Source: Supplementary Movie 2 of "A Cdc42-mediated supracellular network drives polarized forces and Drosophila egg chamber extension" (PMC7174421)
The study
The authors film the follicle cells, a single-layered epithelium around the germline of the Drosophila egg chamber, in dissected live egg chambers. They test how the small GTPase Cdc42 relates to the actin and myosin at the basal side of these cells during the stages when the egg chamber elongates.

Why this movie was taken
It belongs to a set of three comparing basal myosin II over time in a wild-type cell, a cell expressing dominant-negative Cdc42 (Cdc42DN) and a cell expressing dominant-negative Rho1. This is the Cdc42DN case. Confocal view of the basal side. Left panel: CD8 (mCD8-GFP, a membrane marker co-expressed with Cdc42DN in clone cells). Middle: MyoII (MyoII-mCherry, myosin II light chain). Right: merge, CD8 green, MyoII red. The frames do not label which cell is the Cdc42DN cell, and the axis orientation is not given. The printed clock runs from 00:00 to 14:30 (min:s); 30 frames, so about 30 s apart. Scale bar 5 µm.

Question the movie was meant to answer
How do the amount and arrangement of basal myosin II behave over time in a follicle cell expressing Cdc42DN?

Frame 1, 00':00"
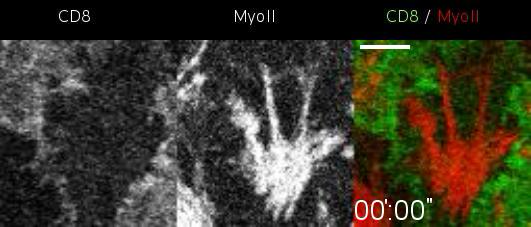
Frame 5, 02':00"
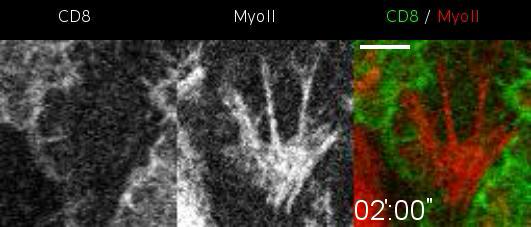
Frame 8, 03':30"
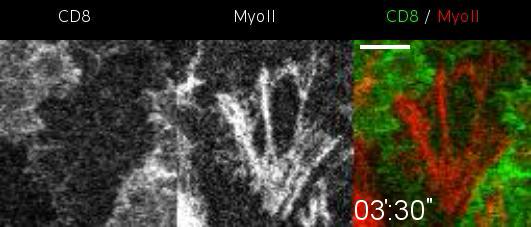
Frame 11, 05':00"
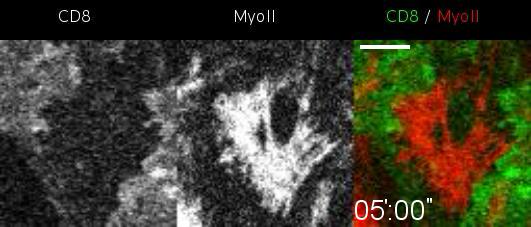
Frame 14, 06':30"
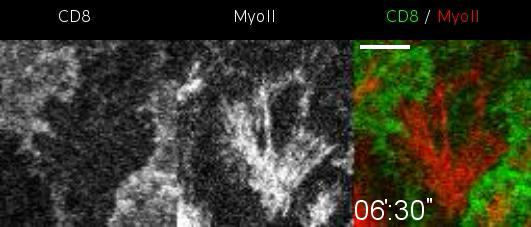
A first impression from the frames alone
The centre of the myosin pulse shifts from the convergence point to the thick-arm side over successive pulses. Seen: at 0:00-1:00 the densest mass sits at the convergence of the arms. At 5:00-5:30 it spans hub and thick arm. At 10:30-11:00 its strongest and longest-lasting part is the broadened thick arm beside the patch, while the convergence point dims early. At 14:30 the dense mass again lies on the thick-arm side, with only a thin tail at the convergence point. By eye the centre moves several micrometres, more than the roughly 1.7 µm shift of the convergence point, so whole-image drift alone should not explain it. It moves away from the CD8-rich neighbour whose own myosin is rising. Inference: the preferred pulse site drifts, perhaps because actin or Rho activators are redistributed by each contraction, or because the neighbour pushes or inhibits the nearer side.

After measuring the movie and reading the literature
Brightest myosin patch wanders between successive pulses
In one follicle cell, over three complete myosin pulses, the brightest part of the pulse moved a few micrometres from the bottom tip of a fan-shaped network to its thick left arm; the cell outline moved too, and the bright spot also wandered in the one normal cell measured.

What cannot be shown comes first: this is one cell with three complete pulses, no other pulsing Cdc42DN cell could be measured, and neither actin, Rho nor focal depth was recorded. No cause is tested.

Basal myosin in the central cell pulses at about 1, 5 and 10 min and is rising again when the movie ends, matching the whole-cell Cdc42DN trace in Fig. 2h.

The first reader is right that the brightest region changes place. In pulse 1 it sits where the arms converge; in pulse 2 it covers arm and hub; in pulse 3 the thick left arm is brightest and outlasts the hub. The smoothed maximum moves about 5.5 µm. Rigid drift does not explain this, since landmarks move 0.3-2.1 µm in differing directions. With landmark-tracked regions, arm/hub at the three peaks is 0.71, 0.97 and 1.05, then about 1.4 from 11 min; the step from pulse 1 to 2 survives changes of region size and position, the step from 2 to 3 lies within them.

The stronger wording does not hold. As pulse 2 decays the maximum returns to the hub. The hub keeps nearly full brightness through three pulses, so the arm joins before the hub fades. The intensity-weighted centroid, the reader's proposed test, moves only about 1.6 µm. The lower cell outline itself moves left by roughly 2-4 µm, and by the end the weighted centroid has nearly its starting sideways offset in the cell. The last frame is not a shown peak.

In the one wild-type cell the brightest tenth also wanders by about 2 µm and the maximum by about 5 µm between pulses. Against my reading, the brightest tenth moves further in the test cell (3-4 µm), wild-type ratios at peaks stay nearer one, and the wild-type cell could not be registered to its outline. So wandering is not special to this cell, but a larger trend here is not excluded.

My explanation, an inference, is ordinary variation in which bundle carries most myosin, made conspicuous by the fan layout and added to displacement of the cell base. The nearest paper opened reports junction-to-medial flow each cycle; fibre position is known to set where myosin loads. Neighbour inhibition fits poorly for pulse 2, because the arm catches up at 3.5-5 min, before the neighbour's myosin has risen much. Tilt is possible late: f23-24 are blurred.

Where I looked, the paper reports whole-cell intensity and central/lateral ratios, not pulse position. The central cell's genotype is uncertain from its intermediate CD8.

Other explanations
(a) True within-cell migration of the preferred pulse site (about 17%). For: outline-corrected mode shift of about 5 µm and brightest-10% shift of about 3 µm by f20-22. Against: three complete pulses in one cell, a reversal inside pulse 2, most of the change between pulses 1 and 2, wandering also in wild type.
(b) The right/lower-right neighbour pushes or inhibits the near side (about 8%). For: its edge advances 1.8-2.4 µm and its myosin rises (lower-right ROI 47 to about 180 by f17), including a small early rise. Against: the arm already equals the hub at f8-11, when that ROI is only 69-85 and the right-hand ROI 21-32; in pulse 3 both cells rise together. Timing argues against it for pulse 2 but cannot exclude it for the late hub dimming.
(c) Tilt or focus change (about 12%). For: f23-24 are blurred with raised background, and the right neighbour's myosin comes up from almost nothing. Against: CD8 of the lower-right neighbour is steady (97-110) and arm and hub lie in one sharp image at f11 and f21. Not testable without a z-stack.
(d) Rigid whole-image drift (about 3%): landmarks move 0.3-2.1 µm in different directions, too little for the mode shift and not in its upward direction.

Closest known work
Nearest: PMC5865161 (opened, passages). Same: in wild type, basal ROCK and myosin flow from junction to medial cortex each cycle, measured by optical flow, so the pulse already has within-cell spatial dynamics. Differs: in the passages read, no pulse-to-pulse change of the maximum and no Cdc42DN. Left as new: only the change of dominant arm over three pulses in one fan-shaped cell.
PMC5399299 (opened, passages): losing E-cadherin redistributes stress fibres and so where myosin oscillates; differs: comparison between cells, not successive pulses in one cell.
PMC11001887 (opened, passages): basal pulses during later follicle-cell spreading, with subcellular signals arriving at the anterior region; differs: stage and context.
PMC7174421 (source, opened): central/lateral redistribution only.
PMC5783953 (search abstract only): theory in which actomyosin-dense regions move as travelling fronts.

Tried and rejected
The first registration script failed on a library argument and was replaced by a cross-correlation tested on a known shift. Dark-hole tracking jumped between two holes from f25, so it was not used. A hub-to-arm line-profile centroid moved less than 1 µm and oscillated rather than trending: a null against a steady drift. In the fixed polygon the mode jumped into the right neighbour at f27-28 (x=163), so those frames were discarded and a segmented mask used. The mask is cropped at top and bottom by the field and its upper border is uncertain. Neighbour inhibition was set aside on timing for pulse 2. Not done: registered wild-type comparison (Movie 1 has no membrane channel) and more Cdc42DN cells (none in the movies opened).

